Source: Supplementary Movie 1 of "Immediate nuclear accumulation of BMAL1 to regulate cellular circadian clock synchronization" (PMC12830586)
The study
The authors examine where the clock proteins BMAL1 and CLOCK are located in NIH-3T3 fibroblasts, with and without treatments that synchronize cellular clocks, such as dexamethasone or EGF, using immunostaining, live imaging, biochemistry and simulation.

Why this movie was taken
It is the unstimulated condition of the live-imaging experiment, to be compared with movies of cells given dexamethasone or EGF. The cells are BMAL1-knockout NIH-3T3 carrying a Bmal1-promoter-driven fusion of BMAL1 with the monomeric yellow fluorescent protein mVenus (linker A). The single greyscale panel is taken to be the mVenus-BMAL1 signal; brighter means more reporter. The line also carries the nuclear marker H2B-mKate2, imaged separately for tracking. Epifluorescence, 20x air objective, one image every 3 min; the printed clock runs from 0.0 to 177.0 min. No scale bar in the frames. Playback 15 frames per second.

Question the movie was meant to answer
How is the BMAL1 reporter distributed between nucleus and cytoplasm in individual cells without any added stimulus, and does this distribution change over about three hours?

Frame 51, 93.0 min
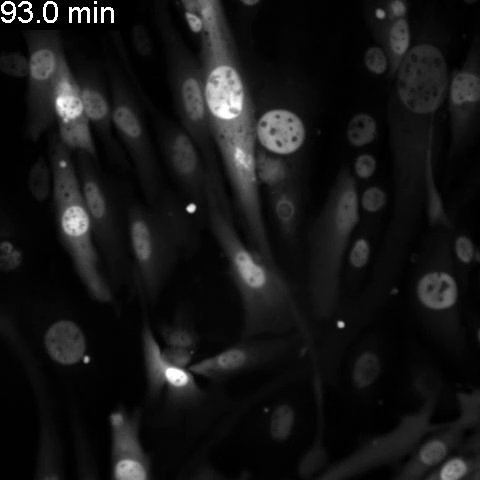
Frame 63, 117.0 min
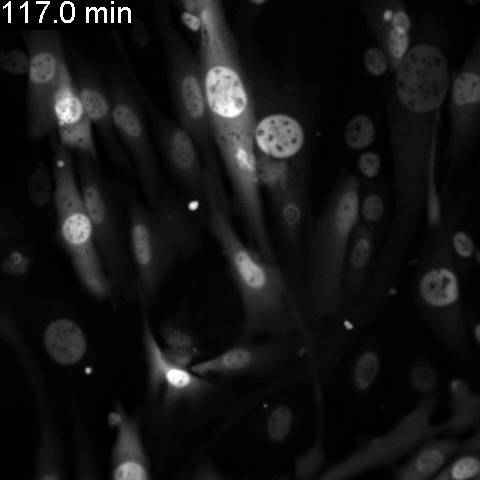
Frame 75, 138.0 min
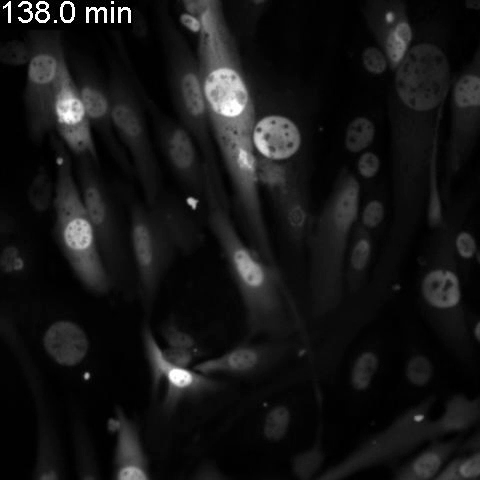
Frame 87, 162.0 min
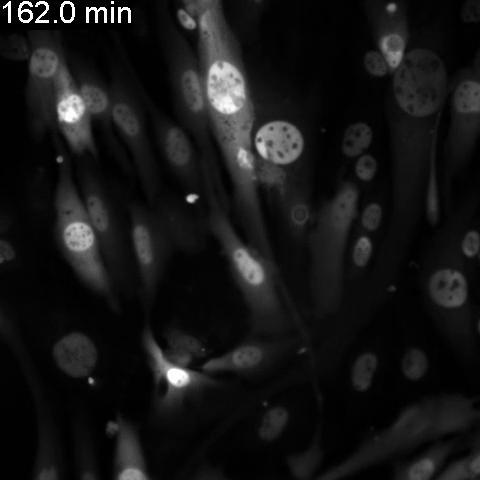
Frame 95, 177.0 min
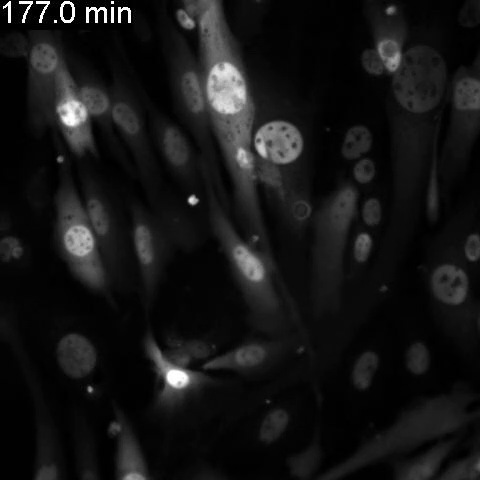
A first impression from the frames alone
A rounded reporter-bearing body indents a nucleus and becomes cupped by a bright crescent. Seen: the body comes down toward the nucleus, touches it by about 108 min, presses in, and is bordered by a bright crescent from about 156 min to the end. Established: a crescent-shaped host nucleus is a feature of cell-in-cell structures. Inference: the fibroblast may be engulfing a live cell or a dying remnant, and the crescent could be a compressed nucleus that keeps its BMAL1. A body lying over the nucleus, with summed light at the edge, could mimic this.

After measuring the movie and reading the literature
A round body dents a fibroblast's nucleus
In one unstimulated mouse fibroblast, a round glowing body about 12 micrometres wide moves against the cell's nucleus and, over about 70 minutes, ends up cupped by bright nuclear material, as happens when a cell has swallowed another cell or a large remnant, although swallowing itself was not seen.

This is one event in one cell, in one of three movies. Whether the body is inside the cell, holds DNA or is alive cannot be tested: there are no optical sections, membrane marker or released H2B images.

A fibroblast at the upper right of the unstimulated movie starts with an ordinary oval nucleus with small dark nucleoli. At about frame 41 a round glowing body enters from the top edge, blurred at first, sharp from about frame 54. It meets the nucleus at about 102-105 min. A bright point forms at the contact, becomes a curved band, and by the end the body sits in a cup of bright nuclear material to its left and below. The first reader's description holds.

The main doubt is that two glowing objects simply overlap in a wide-field image. I added the separate body to an undeformed copy of the same nucleus. With the nuclear tips aligned, overlap predicts a late core of 117-127 units; 70-74 is seen. When the nucleus may shift and rotate and the body may fade by half, the best fit still gives 93-97, and few of the 150 bright surrounding pixels. Against this, the rigid model fits poorly overall even before penetration and does not reproduce the early bright contact, so I rely on the dark core and bright surround only. These show that the nucleus is no longer an undeformed oval beneath the body.

After contact, light from the pair rises 4% in a fixed window, or 13% by threshold, while area falls 7%. The bright parts rise about 1.5-fold. Compaction or thickening explains this without much new BMAL1 import, but that is inference.

The body, about 12 micrometres wide, carries reporter but lacks nucleoli as dark as those of nuclei, suiting a corpse or large remnant. It lies within the host's outline in projection. I put internalisation at 60%; a rounded cell pressing from outside remains the chief rival. Engulfment is not witnessed.

Neither the dexamethasone nor the EGF movie shows such an event (0 of 2), and another ring-shaped body in this movie dents nothing.

I found no mention in the source paper; Fig. 3b's crop leaves this cell out, and Supplementary Figs 6-7 do not show it. The kind of event is known: fibroblasts taking up dead neighbours develop crescent nuclei with denser chromatin at the contact (PMC7864402). What remains new is a continuous view in one untreated 3T3 cell. It is real, ordinary in kind and of modest interest.

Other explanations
(1) Pure overlap with summed light on an undeformed nucleus: may contribute to the early lens (not reproduced quantitatively); rejected for the late core, 70-74 against 117-127 fixed and 93-97 freely fitted. ~5%. (2) External rounded or dying cell pressing from above or below: fits the blurred-then-sharp arrival; would also deform the nucleus; not excluded. ~25-30%. (3) Host contraction or thickening: light up 4-13%, area down 7%; could add brightness, does not by itself make a body-shaped hole. ~5% alone. (4) Second nucleus or large micronucleus: lacks nucleoli, enters from off-frame. ~5%. (5) New BMAL1 import into the crescent: not required since light is nearly conserved, but a 4-13% rise leaves room for a small one; unlikely. (6) Scaling, saturation, splicing: adjacent bright dot does not brighten, max 170 of 255, no jump.

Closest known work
Nearest: PMC7864402 (opened), adherent human fibroblasts and epithelial lines take up heat-killed homotypic cells; host nucleus deforms progressively to a crescent with denser chromatin at the contact. Same: fibroblast host, round body, crescent, near-confluent layer. Differs: added dead cells, human lines, stages compared across cells, no clock reporter. Left as new: one continuously followed untreated NIH-3T3 cell. Also opened: PMC8325834 (leukocyte uptake deforms host nucleus); PMC5719076 (3 um phagosomes move persistently to the macrophage nucleus, much faster and smaller); PMC10120019 (lipid droplets indent hepatocyte nuclei); PMC3344932 (fibroblasts take up apoptotic bodies); PMC10907354 and PMC3409234, crescent host nuclei in cell-in-cell structures.

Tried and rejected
Rigid overlay, aligned and freely fitted: rejected late on core and ring; rms not discriminating and early bright lens not reproduced. Dex overlapping body as a positive control for summed light: ambiguous, bright and out of focus. Fixed-position control nuclei: unusable because nuclei drift. Nuclear light outside the body disc: fall from 39k to 24k depends on the body fit, which jumps between k44 and k46, so not used. BMAL1 with efferocytosis/entosis search gave a macrophage BMAL1-MERTK title, not opened.

